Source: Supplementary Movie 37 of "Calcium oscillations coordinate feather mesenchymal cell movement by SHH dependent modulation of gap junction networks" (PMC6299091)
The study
The authors culture embryonic chicken dorsal skin and study how ion channels, gap junctions and Sonic hedgehog (SHH) signalling relate to calcium and cell movement while feather buds elongate.

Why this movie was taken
It tests short-term treatment with Cyclopamine, which blocks SHH signalling, together with high KCl, which depolarises cells. The bud expresses GCaMP6s (green, brighter when calcium rises) and mCherry (red, used to normalise for uneven viral expression), delivered by a virus. Left panel: the two fluorescence channels. Right panel: the same field as a pseudocolour GCaMP6s/mCherry ratio; in the paper's other ratio movies blue is low and red is high, but no scale is given for this one. The printed clock runs from 00:00 to 10:00, probably minutes:seconds. "Cyclopamine" is printed at the start. The embryonic stage, dose and time of KCl application are not stated in the text available. Scale bar 50 µm.

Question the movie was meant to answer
How does the calcium signal in the bud behave during short-term Cyclopamine treatment and on KCl application?

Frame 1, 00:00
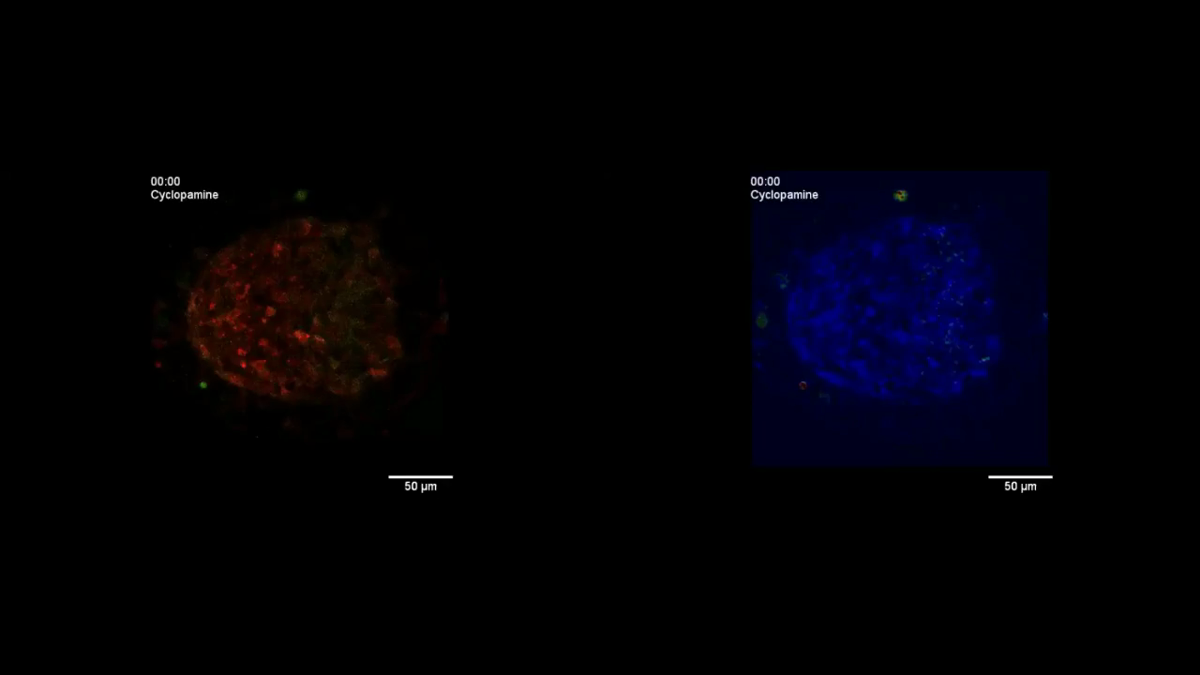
A feather bud is a mound of dermal mesenchyme capped by epithelium, and it elongates as the mesenchymal cells move and rearrange. SHH, secreted by the bud epithelium, signals to the mesenchyme through Smoothened, the protein cyclopamine inhibits. Calcium can enter the cells through voltage-gated or store-operated channels, and gap junctions can pass ions and small messengers between neighbours, so that a group may act together. High KCl collapses the potassium gradient and depolarises the membrane; if functional voltage-gated calcium channels are present, calcium should rise. The experiment therefore asks whether cells deprived of SHH signalling for a short time stay quiet, and whether they can still respond to depolarisation.

At the start, under cyclopamine, most of the bud appears to be at low calcium: the ratio sits at what is probably the bottom of its scale almost everywhere, with cell-to-cell patchiness. Virus expression is mosaic, with mCherry strong in one half and GCaMP6s relatively more evident in the other. Small points of higher ratio cluster in that second half. They are smaller than whole cells and lie where mCherry is weak, so a small denominator could produce them; local calcium elevation remains possible. One frame cannot show whether any cell is oscillating.

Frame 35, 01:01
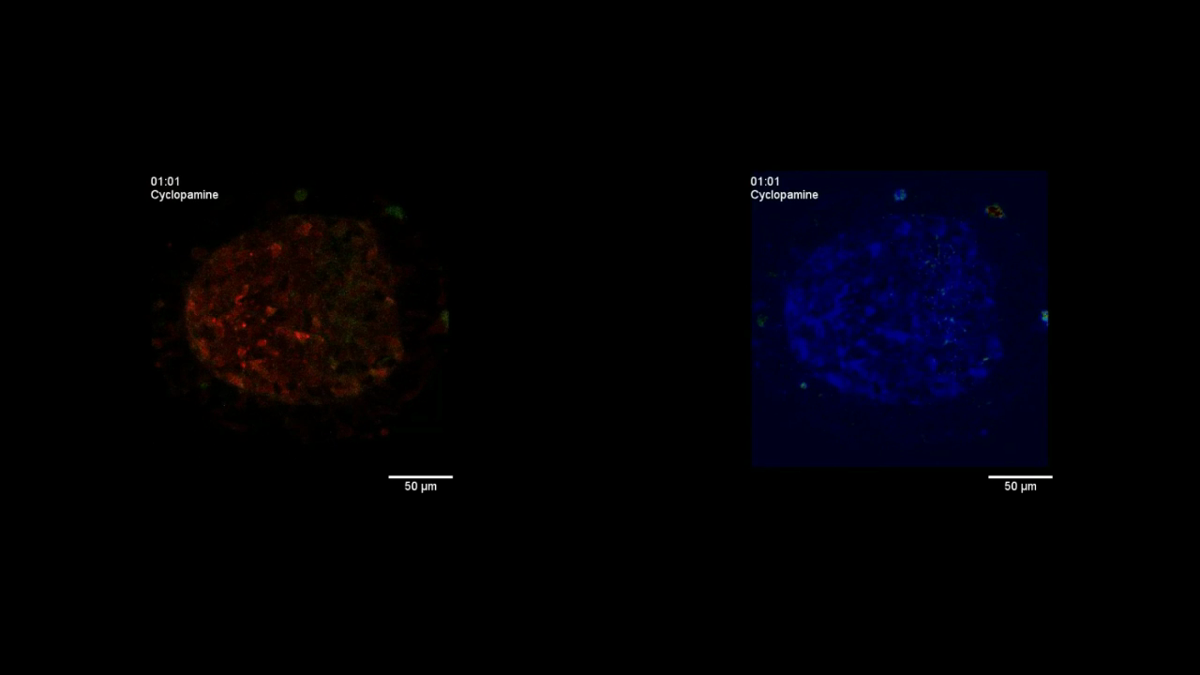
The bud mesenchyme stays at low calcium through the first minute under cyclopamine: no cell group inside it rises together, and no wave crosses it. The fine high-ratio points remain confined to the weakly mCherry-expressing half but keep changing position within seconds without filling out into whole cells, which favours noise over a small denominator, though brief local calcium events are not excluded.

Scattered cells outside the bud behave differently. One beyond its edge, not evident at the start, appears by about 00:27 and reaches a high ratio by 01:01. Meanwhile a small round cell on the opposite side falls from high to low ratio, mostly after 00:38; its GCaMP6s drops to less than half while mCherry dims only slightly, so this is probably a real loss of calcium. Another cell at the field margin brightens late and a fourth declines, but their mCherry changes in the same direction and focus begins to shift near 01:00, so these two are weaker evidence. The sensor does seem to work here, so the bud's quiet is meaningful. Without an untreated bud, it cannot yet be attributed to SHH blockade.

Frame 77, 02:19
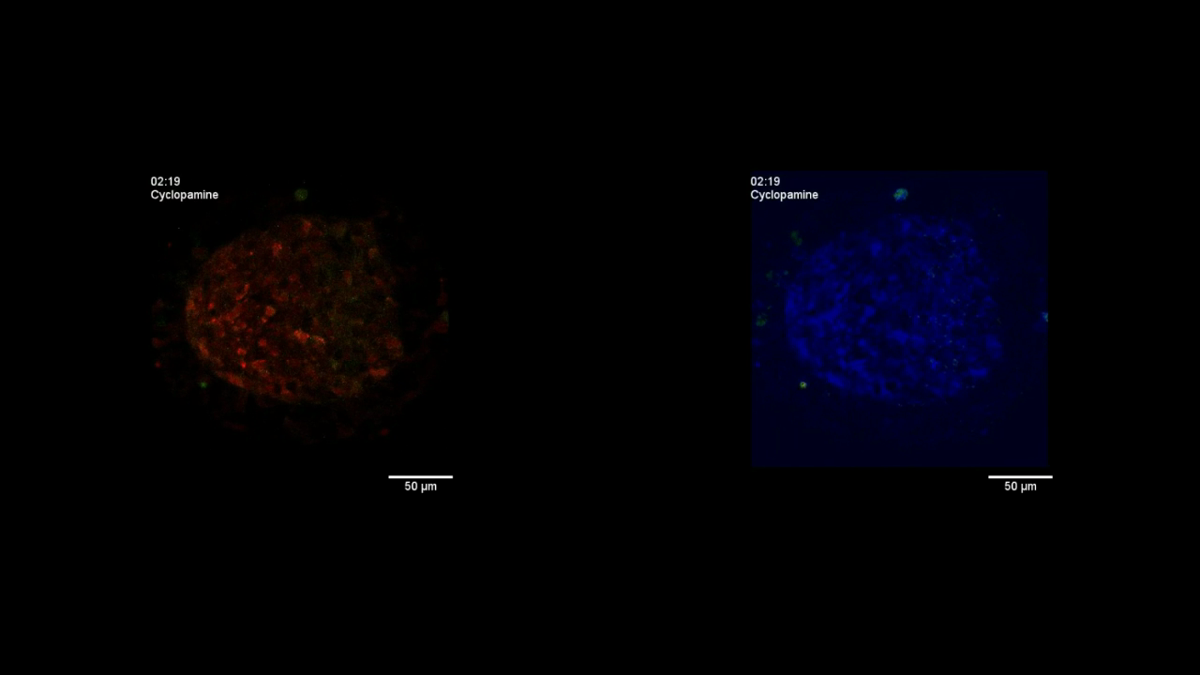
The bud mesenchyme stays at low calcium overall, but it is not completely silent. One cell near the bud edge, on the weakly mCherry-expressing side, rises by 01:12, is brightest around 01:26 and is much reduced by 01:40. The tissue moves through focus between about 01:00 and 01:45, and mCherry in this cell also rises, but it peaks earlier and less: GCaMP6s roughly doubles relative to mCherry, so a real calcium transient remains likely. A second spot near the same edge flashes around 01:56. Their neighbours do not follow and no wave spreads; whether gap junctions are closed or the signals are too small to pass on cannot be told.

Outside the bud, the bright cell beyond the edge fades between 01:12 and 01:40, but its mCherry rises and falls too, so it probably passed through focus. Near the opposite field margin a different event occurs at about 01:35: one cell brightens roughly tenfold in GCaMP6s, its neighbour follows within a few seconds, and both are quiet again by about 01:50. Much of that is calcium, and the order suggests a signal passing between these two cells. A small round cell nearby climbs again by 02:05–02:19. Nothing yet resembles a bud-wide depolarisation response.

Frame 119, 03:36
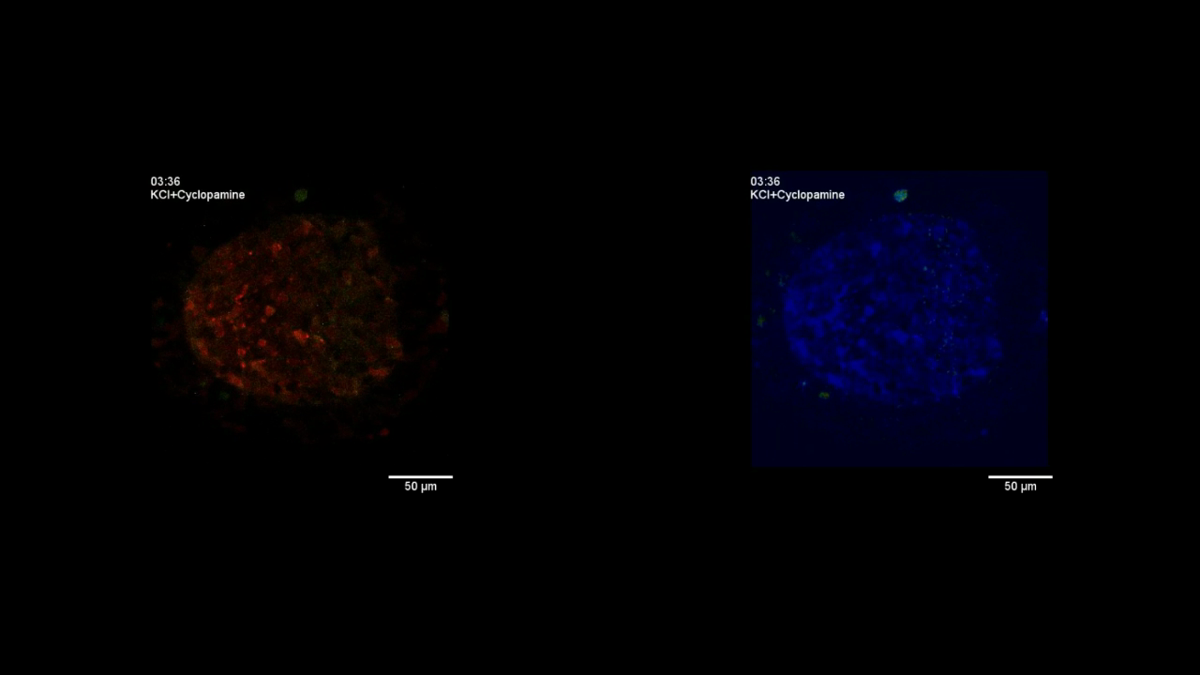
KCl is now on the bud, with the label changing between 02:57 and 03:09, yet the mesenchyme has not shown a depolarisation response by 03:36. Its ratio stays near the bottom of the scale across both halves, and no cell group rises together. Before KCl, one cell-sized spot inside the bud brightened slightly at 02:44 and was gone by 02:57, perhaps another brief, isolated transient.

If KCl has reached and depolarised these cells, little calcium is entering through voltage-gated channels. SHH blockade may have made the channels unavailable, or these cells may have few to begin with. Around half a minute may also be too short for KCl to penetrate the tissue, so the silence is provisional.

Outside the bud, the small round cell falls from a high ratio at 02:57 to low by 03:22, while its neighbour becomes more evident by 03:36. Their opposite changes do not suggest a shared KCl response; drift through focus could contribute, as the fluorescence pattern also shifts slightly by 03:36.

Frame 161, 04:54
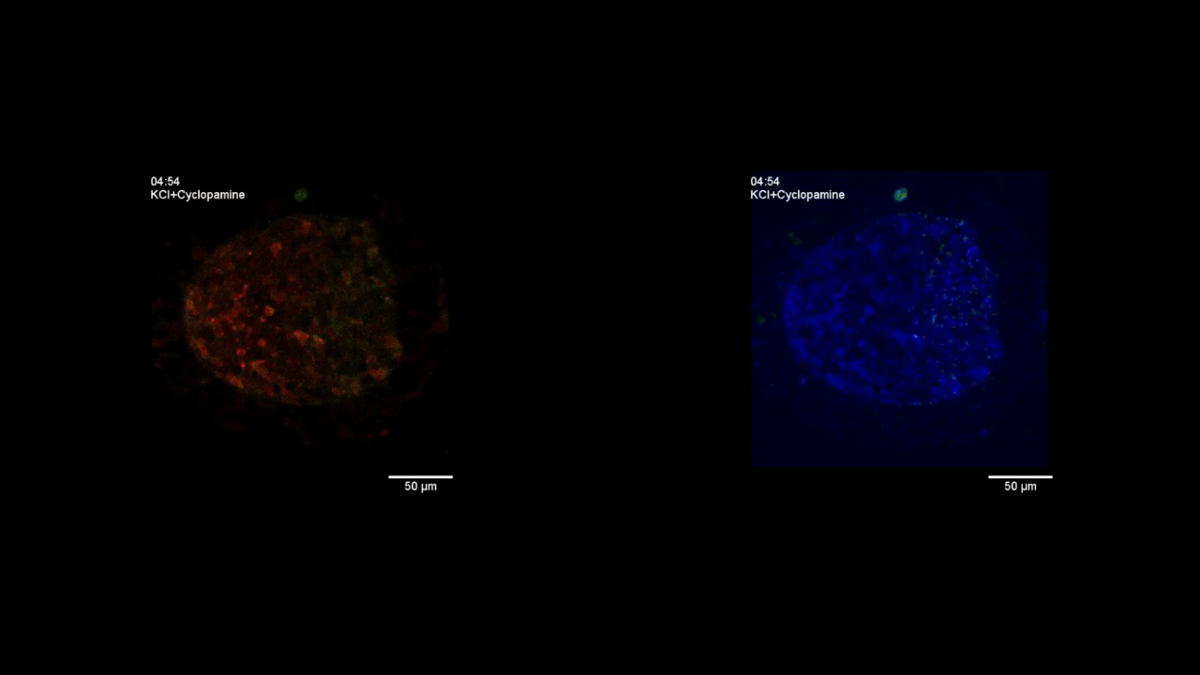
The bud mesenchyme is beginning to respond to KCl. Until about 04:26 it stays nearly as quiet as before. High-ratio points then multiply in the weakly mCherry-expressing half at 04:40 and are denser at 04:54, when GCaMP6s there is about 40% above its level before KCl. In the middle and the strongly mCherry-expressing half GCaMP6s has also crept up, by roughly 15–25%, although their ratio still looks low because a small rise stays below the visible threshold. The whole bud is therefore probably starting together, with the edge rising most. The silence at 03:36 was at least partly a delay.

A lag of about a minute and a half after the label change at 03:03 could reflect slow KCl exchange and penetration, followed by calcium entry through voltage-gated channels; release from stores is also possible. No travelling wave is evident in the bud.

Outside the bud, the two neighbouring cells that fired around 01:35 fire again at 04:18, in the same order and about three seconds apart, and a third next to them brightens more weakly by 04:26. This looks like a brief signal passing among neighbours, unlike the bud's slow rise.

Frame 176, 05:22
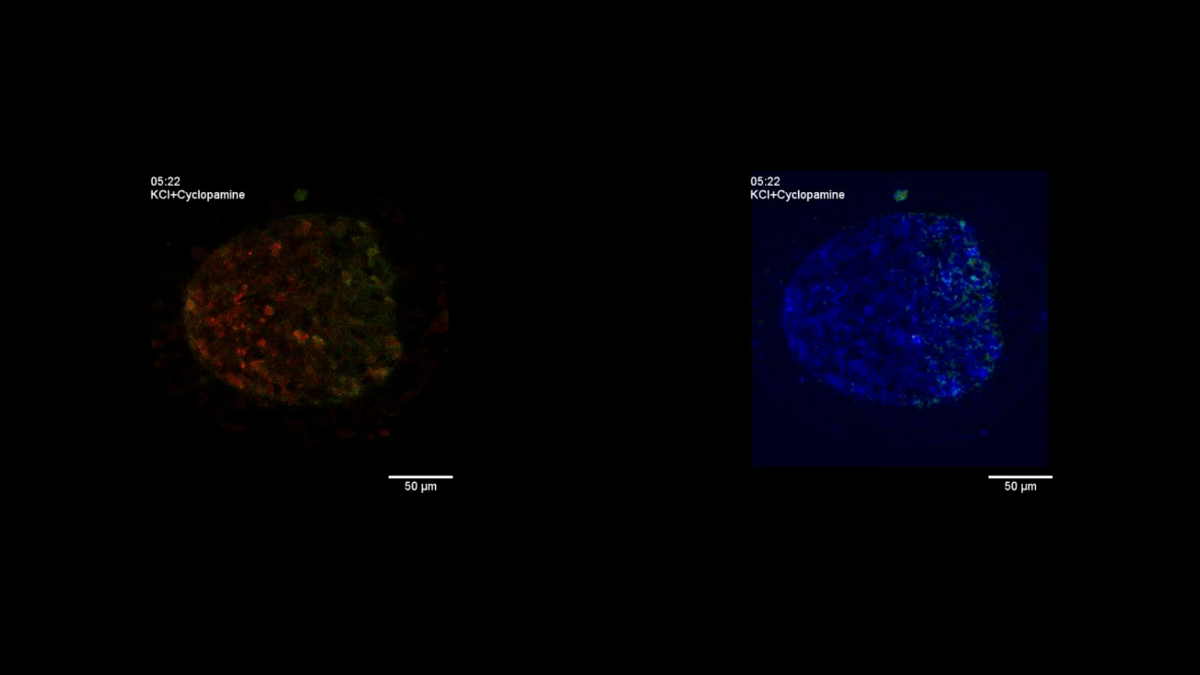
The bud mesenchyme is now more convincingly raising its calcium under KCl. On the weakly mCherry-expressing side GCaMP6s climbs without a pause, from about 1.4 to 2.1 times its level before KCl, and from 05:08 to 05:22 the high-ratio points there become denser and merge into patches, some about the size of a cell, near the bud edge. Several patches stay in roughly the same place over successive frames, and mCherry is steady, so a small denominator is an unlikely explanation.

This gradual, sustained build-up differs from the single-cell transient seen before KCl. It fits many cells depolarising as KCl penetrates, with calcium entering through voltage-gated channels, possibly joined by store release. If so, short cyclopamine treatment has not abolished their ability to respond. Patches appear at separate sites without an advancing front, so shared exposure to KCl explains the pattern more simply than spread through gap junctions.

The strongly mCherry-expressing half still has a low ratio, but its GCaMP6s is now 40–50% up, as it is in the middle, so these cells are responding too, only more weakly.

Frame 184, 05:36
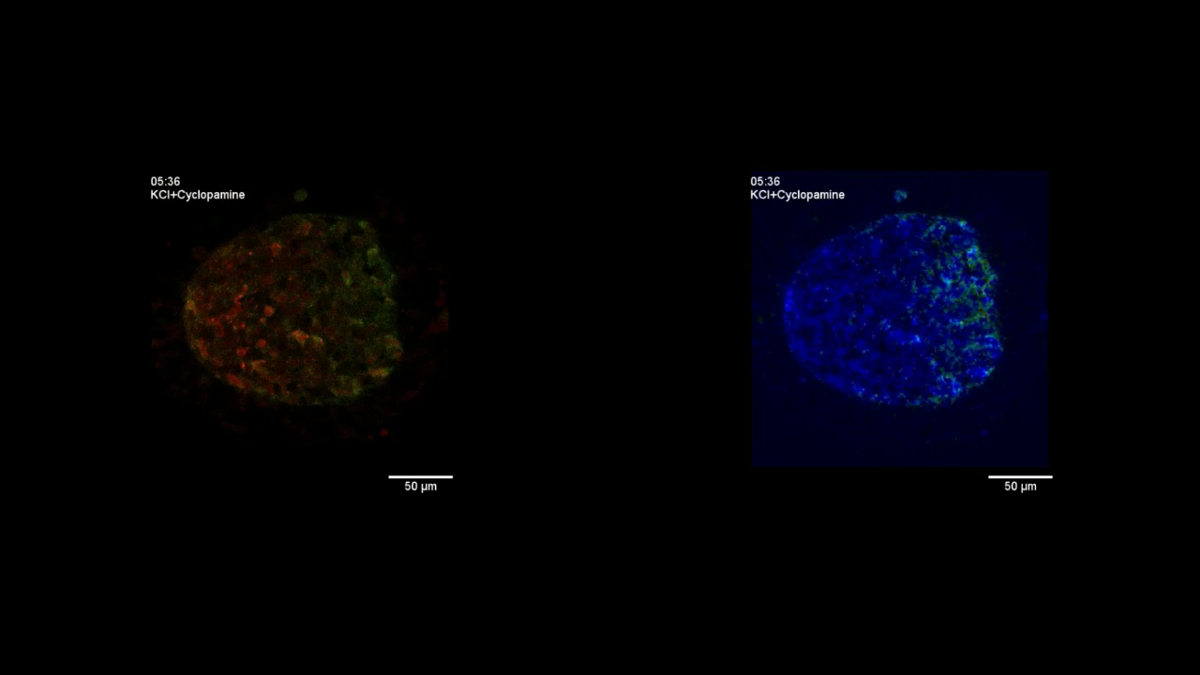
The bud mesenchyme is still raising its calcium under KCl, and the rise is gathering pace. From 05:28 to 05:36 the separate patches on the weakly mCherry-expressing side join into a nearly continuous mesh along the bud edge, where GCaMP6s reaches almost three times its level before KCl. Cell-sized gaps remain low, so the response is uneven; some of these cells may respond less or express little sensor.

The mesh thickens in place without a travelling front, which still fits sustained depolarisation and calcium entry across many cells. The edge rises most in GCaMP6s itself, so low mCherry exaggerates this lead but does not create it; its cells may receive KCl sooner or carry more calcium channels.

Elsewhere GCaMP6s has risen 70–80%, including in the strongly mCherry-expressing half, where only sparse small points show in the ratio from about 05:30. The ratio there hides a rise already shared by the tissue.

The cell beyond the edge falls in ratio meanwhile, so a field-wide brightening is unlikely to explain the bud's response.

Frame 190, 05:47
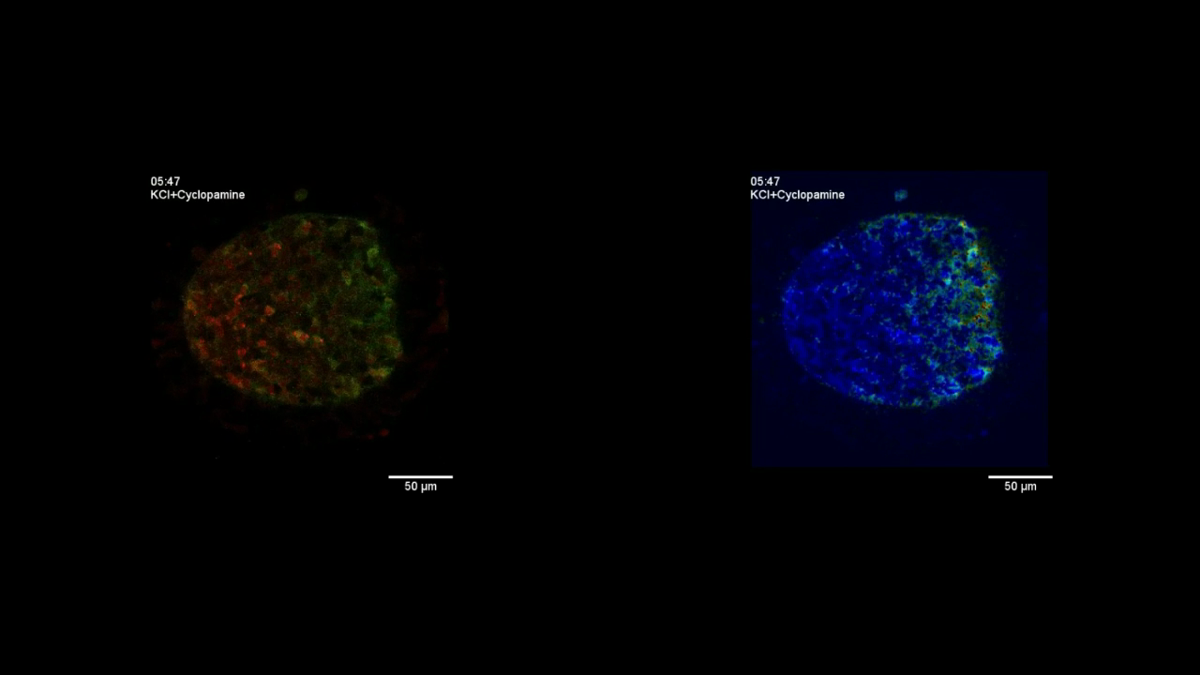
The bud's calcium response to KCl is strengthening throughout the tissue. Along the weakly mCherry-expressing edge, the highest ratios yet appear from 05:41 and persist to 05:47, with GCaMP6s about 3.5 times its level before KCl, although the most extreme points are smaller than cells and probably exaggerated by little mCherry. The mesh of raised ratio also extends toward the middle of the bud and along its rim on both flanks.

This apparent inward extension is mostly a general rise crossing the visible threshold later where mCherry is stronger: GCaMP6s in the middle and in the strongly mCherry-expressing half was already up and is now about double. Many sites thicken together, so it does not look like a cell-to-cell wave, and there is little sign of KCl recruiting deeper cells one after another.

Only the rounded end farthest from that edge is lagging in pace, with GCaMP6s up about 1.8-fold and rising more slowly. The cell beyond the edge changes little, so the rise remains specific to the bud.

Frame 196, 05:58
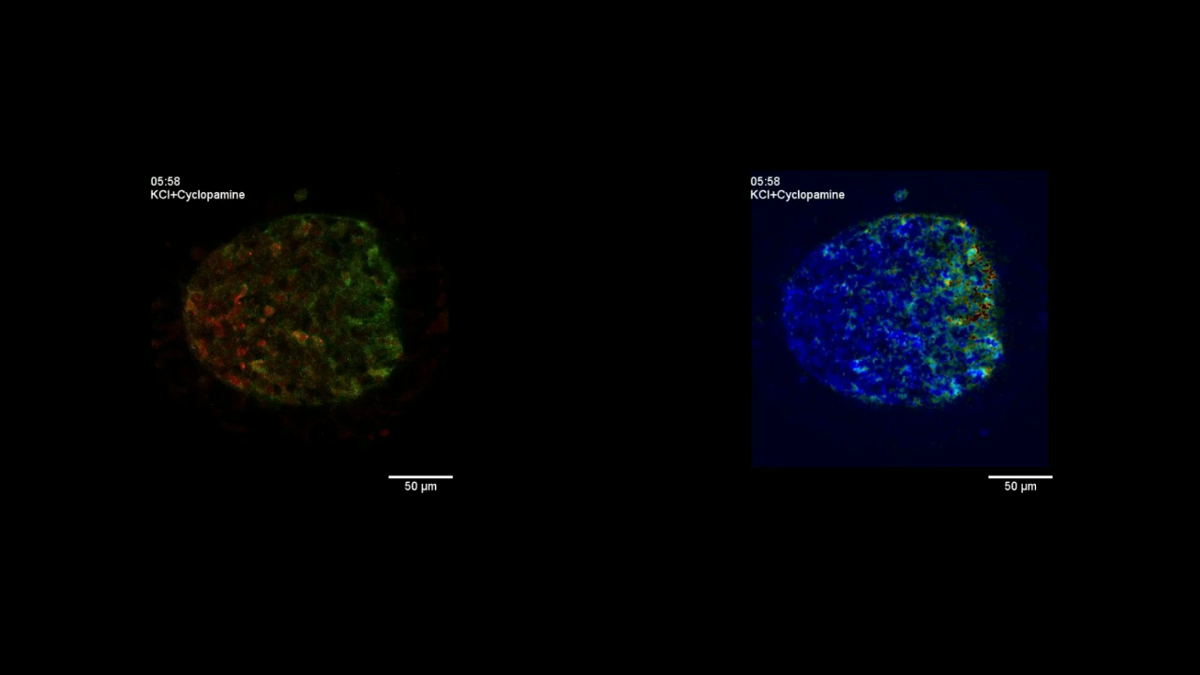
The bud's calcium response to KCl continues to climb steadily and is now visible in the ratio within the strongly mCherry-expressing half. From 05:53 a few patches about the size of a cell light up there and stay raised to 05:58, including one toward the lower flank where GCaMP6s also brightens. These cells have not just joined: GCaMP6s in that half was already rising and is now about 2.6 times its level before KCl. Their low ratio reflected a smaller rise over abundant mCherry rather than a delay.

On the weakly mCherry-expressing side, the highest ratios spread along the edge and the mesh thickens through the middle of the bud. GCaMP6s there is more than fourfold and nearly threefold up respectively, while average mCherry hardly changes, which fits sustained calcium entry under depolarisation.

New patches appear at separated sites, still without a travelling front. Shared, uneven exposure to KCl remains the simpler explanation, though local spread between coupled neighbours is not excluded.

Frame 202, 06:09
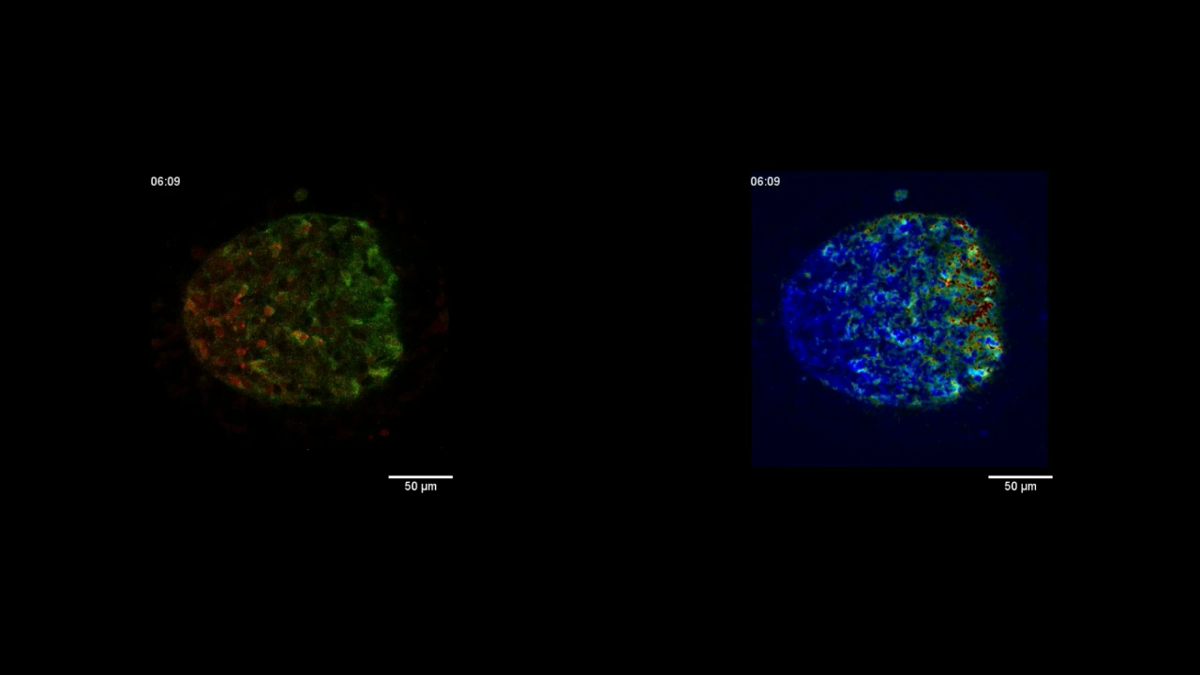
The bud's calcium response to KCl is still growing. Between 05:58 and 06:04 raised ratio thickens along one flank and in the bud's centre, and by 06:06–06:09 it forms a loose mesh well into the strongly mCherry-expressing half, where the cell-sized patch on the lower flank stays raised. GCaMP6s is now about fivefold up along the weakly mCherry-expressing edge and about threefold in the middle and the other half.

The rounded far end, where the ratio stays low, is not silent: its GCaMP6s has nearly doubled but is levelling off. The response is therefore graded along the bud in GCaMP6s itself, not only in the ratio, and most sites along the gradient brighten together rather than in sequence. Cells at that end may carry fewer calcium channels or start from a different resting state.

The treatment label disappears at 06:04. In the same paper's nifedipine movie, labels with the same timing match the stated dosing period, so KCl and cyclopamine were probably being washed out from here. The continuing rise shows no recovery yet, as expected if exchange through the tissue is slow.

